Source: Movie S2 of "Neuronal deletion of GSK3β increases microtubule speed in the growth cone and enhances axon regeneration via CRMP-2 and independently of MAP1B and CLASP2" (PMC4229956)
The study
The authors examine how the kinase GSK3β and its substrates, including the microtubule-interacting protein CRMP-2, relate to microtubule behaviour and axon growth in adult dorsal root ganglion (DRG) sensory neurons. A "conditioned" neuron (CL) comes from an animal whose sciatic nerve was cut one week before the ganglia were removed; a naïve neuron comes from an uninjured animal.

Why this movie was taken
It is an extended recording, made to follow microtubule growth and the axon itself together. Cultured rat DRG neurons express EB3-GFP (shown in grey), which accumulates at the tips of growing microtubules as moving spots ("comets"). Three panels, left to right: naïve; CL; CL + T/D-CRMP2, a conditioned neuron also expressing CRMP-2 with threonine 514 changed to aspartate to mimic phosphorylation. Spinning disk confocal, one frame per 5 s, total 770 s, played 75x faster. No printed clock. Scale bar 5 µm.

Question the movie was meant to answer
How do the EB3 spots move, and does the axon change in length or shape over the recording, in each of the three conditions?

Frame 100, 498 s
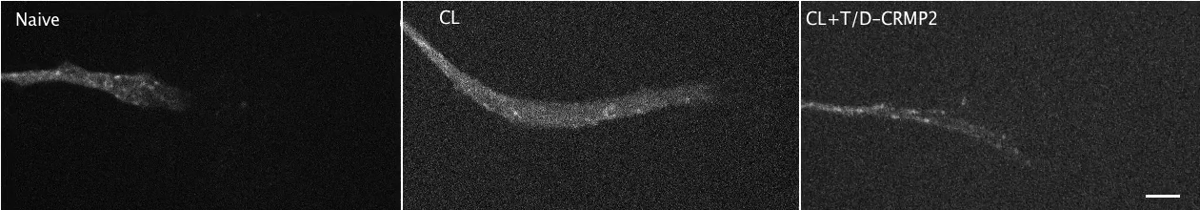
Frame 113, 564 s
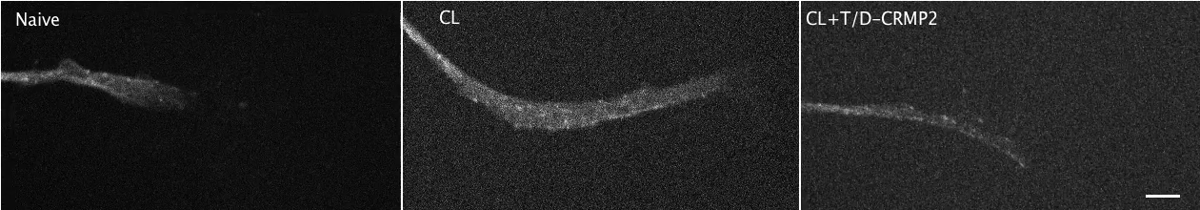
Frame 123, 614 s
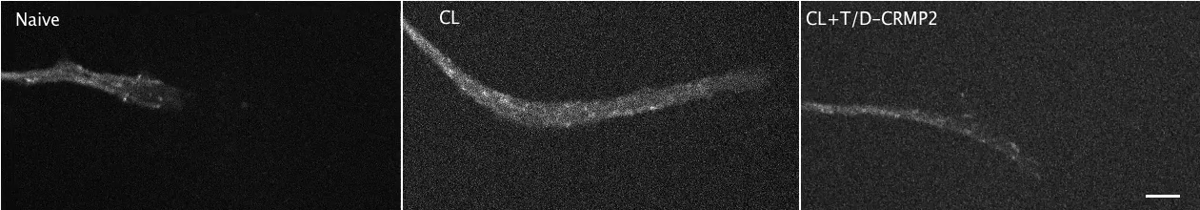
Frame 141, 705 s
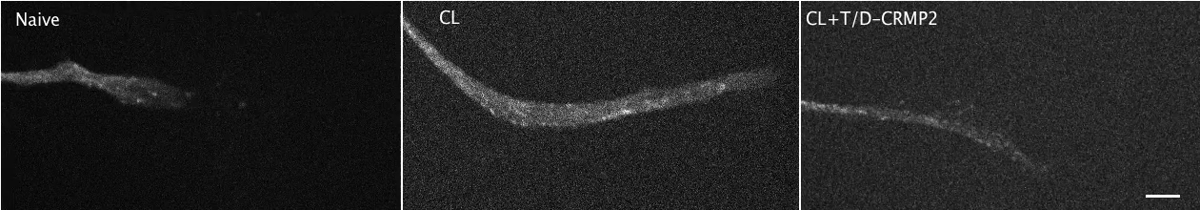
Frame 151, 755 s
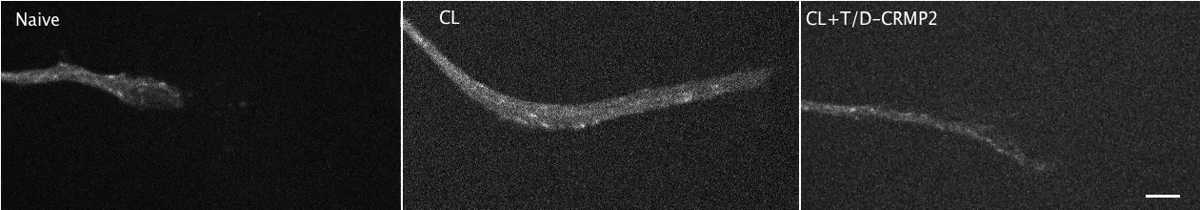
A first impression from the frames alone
The conditioned axon opens a faint fan first, fills it with EB3-GFP, and narrows it into shaft in about a minute. The frames show a dim, broad fan ahead of the bright end from about 549 s, clear at 564-569 s. The bright axon body moves into it by 594 s, and the result is shaft-like by 614 s. The new length is then kept to 770 s. A smaller version at about 342-372 s has the same order. Protrusion, engorgement and consolidation is the classic growth cone cycle. Inference: in this axon the rate-limiting event may be the opening of the fan, since comets ran tipward both before and after it. About a third or more of the whole advance falls in this one episode, so a mean extension rate would hide the mechanism.

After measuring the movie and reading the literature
An axon tip spreads, fills, then narrows
In one injury-primed sensory neuron, the axon made about a quarter to two fifths of its recorded growth in roughly a minute, when a dim fan spread ahead of the tip, brightened and narrowed, as expected from the textbook growth-cone cycle; this was one event in one axon.

No movie here carries a membrane, actin or volume label, and only one conditioned axon was measured, so mechanism is untested.

What is seen is clear in that one axon. Ahead of the tip there is no measurable signal until about frame 110. A sheet about 4 µm wide then appears, at full extent while still near a third of its final brightness, and reaches working brightness by about frame 122. Shaft brightness is steady and a neighbouring control area does not change, which argues against a focus or gain change. The sheet narrows from 3.7 to 2.85 µm after matching for noise, and the length is largely kept. The episode gives 36-39% of the advance by two thresholds but 23% by a stricter one, in 9% of the time.

Two results weaken the original wording. Each position brightens along one continuous curve, so opening and filling overlap. The filling also runs from base to tip at 2.9 s/µm, so I withdraw my earlier view that it brightened all at once. That speed is still about three times the average comet speed in the paper. Free EB3-GFP should cross the region in seconds. I infer a thin lamella that thickens, perhaps helped by microtubules, since spots are detected in it within a few frames.

Fan opening as the rate-limiting event is not shown. Dim-edge steps lead bright-edge steps by about 35-40 s, even without this episode, but order is not limitation. Most of the growth came earlier as slower creep, and only 1 of 3 area-gain bouts in this axon is kept and brightened. The proposed smaller cycle at 342-372 s does not pass.

Across 8 panels of the three long movies the detector finds this event and one in a lox/lox growth cone that I did not verify; six panels give none. Those zeros are weak for the GSK3β(+/-) and T/D axons, whose advance the detector misses. The GSK3β(+/-) axon does grow in a burst.

The paper reports greater elongation and shows only first and last frames of this movie; the other still-frame figures do the same. The cycle is standard: PMC4870373 describes it and shows protrusion followed by central-domain advance, and PMC3823856 calls it the prevailing theory. What remains new is the timing and width of one event in a conditioned adult axon. Testing whether opening sets the pace would need membrane and actin labels in many axons.

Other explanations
1. EB3-GFP entering a pre-existing thin margin (the reader's refutation), about 8%. Against: fan ROI at f101-109 was 32.9 versus 32.8 above and 32.0 below, against 9-14 grey levels added at f114-116. The decisive test, a membrane dye, cannot be run here, so a margin with no detectable GFP remains possible.
2. Focus change or drift, about 4%. Against: shaft steady at 93-96, change local and kept. Local settling of the tip into focus is not excluded.
3. Microtubule- or comet-driven filling, a possible contributor. For: detected spots at x345-353 in f115-118 and a base-to-tip gradient. Against: spread is about three times faster than mean comet speed, interval excluding it. Single comets can be faster than the mean and none was tracked through the fan.
4. Guidance along a faint static line present from f1 (2.5-4 grey levels). The axon runs roughly parallel and ends about 2 µm from it. Untested.
5. Threshold effect: explains the abrupt edge jump, not the ROI rise.

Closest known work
Nearest: PMC4870373 (opened). It states the cycle (P-domain protrusion, engorgement by microtubules, organelles and vesicles, consolidation into neurite) and shows P-domain protrusion followed by C-domain advance, with fluctuating growth rate. Same order; differs in Aplysia, DIC, minutes to hours. It cites Goldberg & Burmeister 1986, not opened.
PMC3823856 (opened): calls protrusion, engorgement and consolidation the prevailing theory and contrasts it with bulk cytoskeletal advance.
PMC4713067 (opened): DRG lamellipodia cycle with period 86.5 s and persistence length about 1.5 µm; cyclic, not a kept advance.
PMC5544698 (opened): bulk microtubule translocation in chick sensory axons.
PMC9917429 (opened): EB1 needed for growth cone advance.
Left as new: only the timing and widths of one such event with EB3-GFP in a conditioned adult DRG axon.

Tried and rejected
- My earlier claim that the fan filled almost all at once came from 3-frame-smoothed thresholds. Unsmoothed fits show a base-to-tip gradient, so it is withdrawn.
- Highest-brightness edge: jumpy, 23%.
- First lag analysis in other movies failed, with the scale bar in the noise band or thresholds too low.
- In a check the T/D total (0.6 µm) is a tracking failure, as a check shows about 6.6 µm; S8 lags reflect near-stationary tips. Neither is used.
- The 25-75% threshold delay does not mark a fan: medians 18, 17, 21 frames in CL, S5(+/-), T/D. Inside the fan it is 6-13 frames, shorter than earlier in the same axon, but late plateaus lengthen the early values.
- Half-maximum width too noisy, replaced by a check.
- The area detector is insensitive to thin advances.

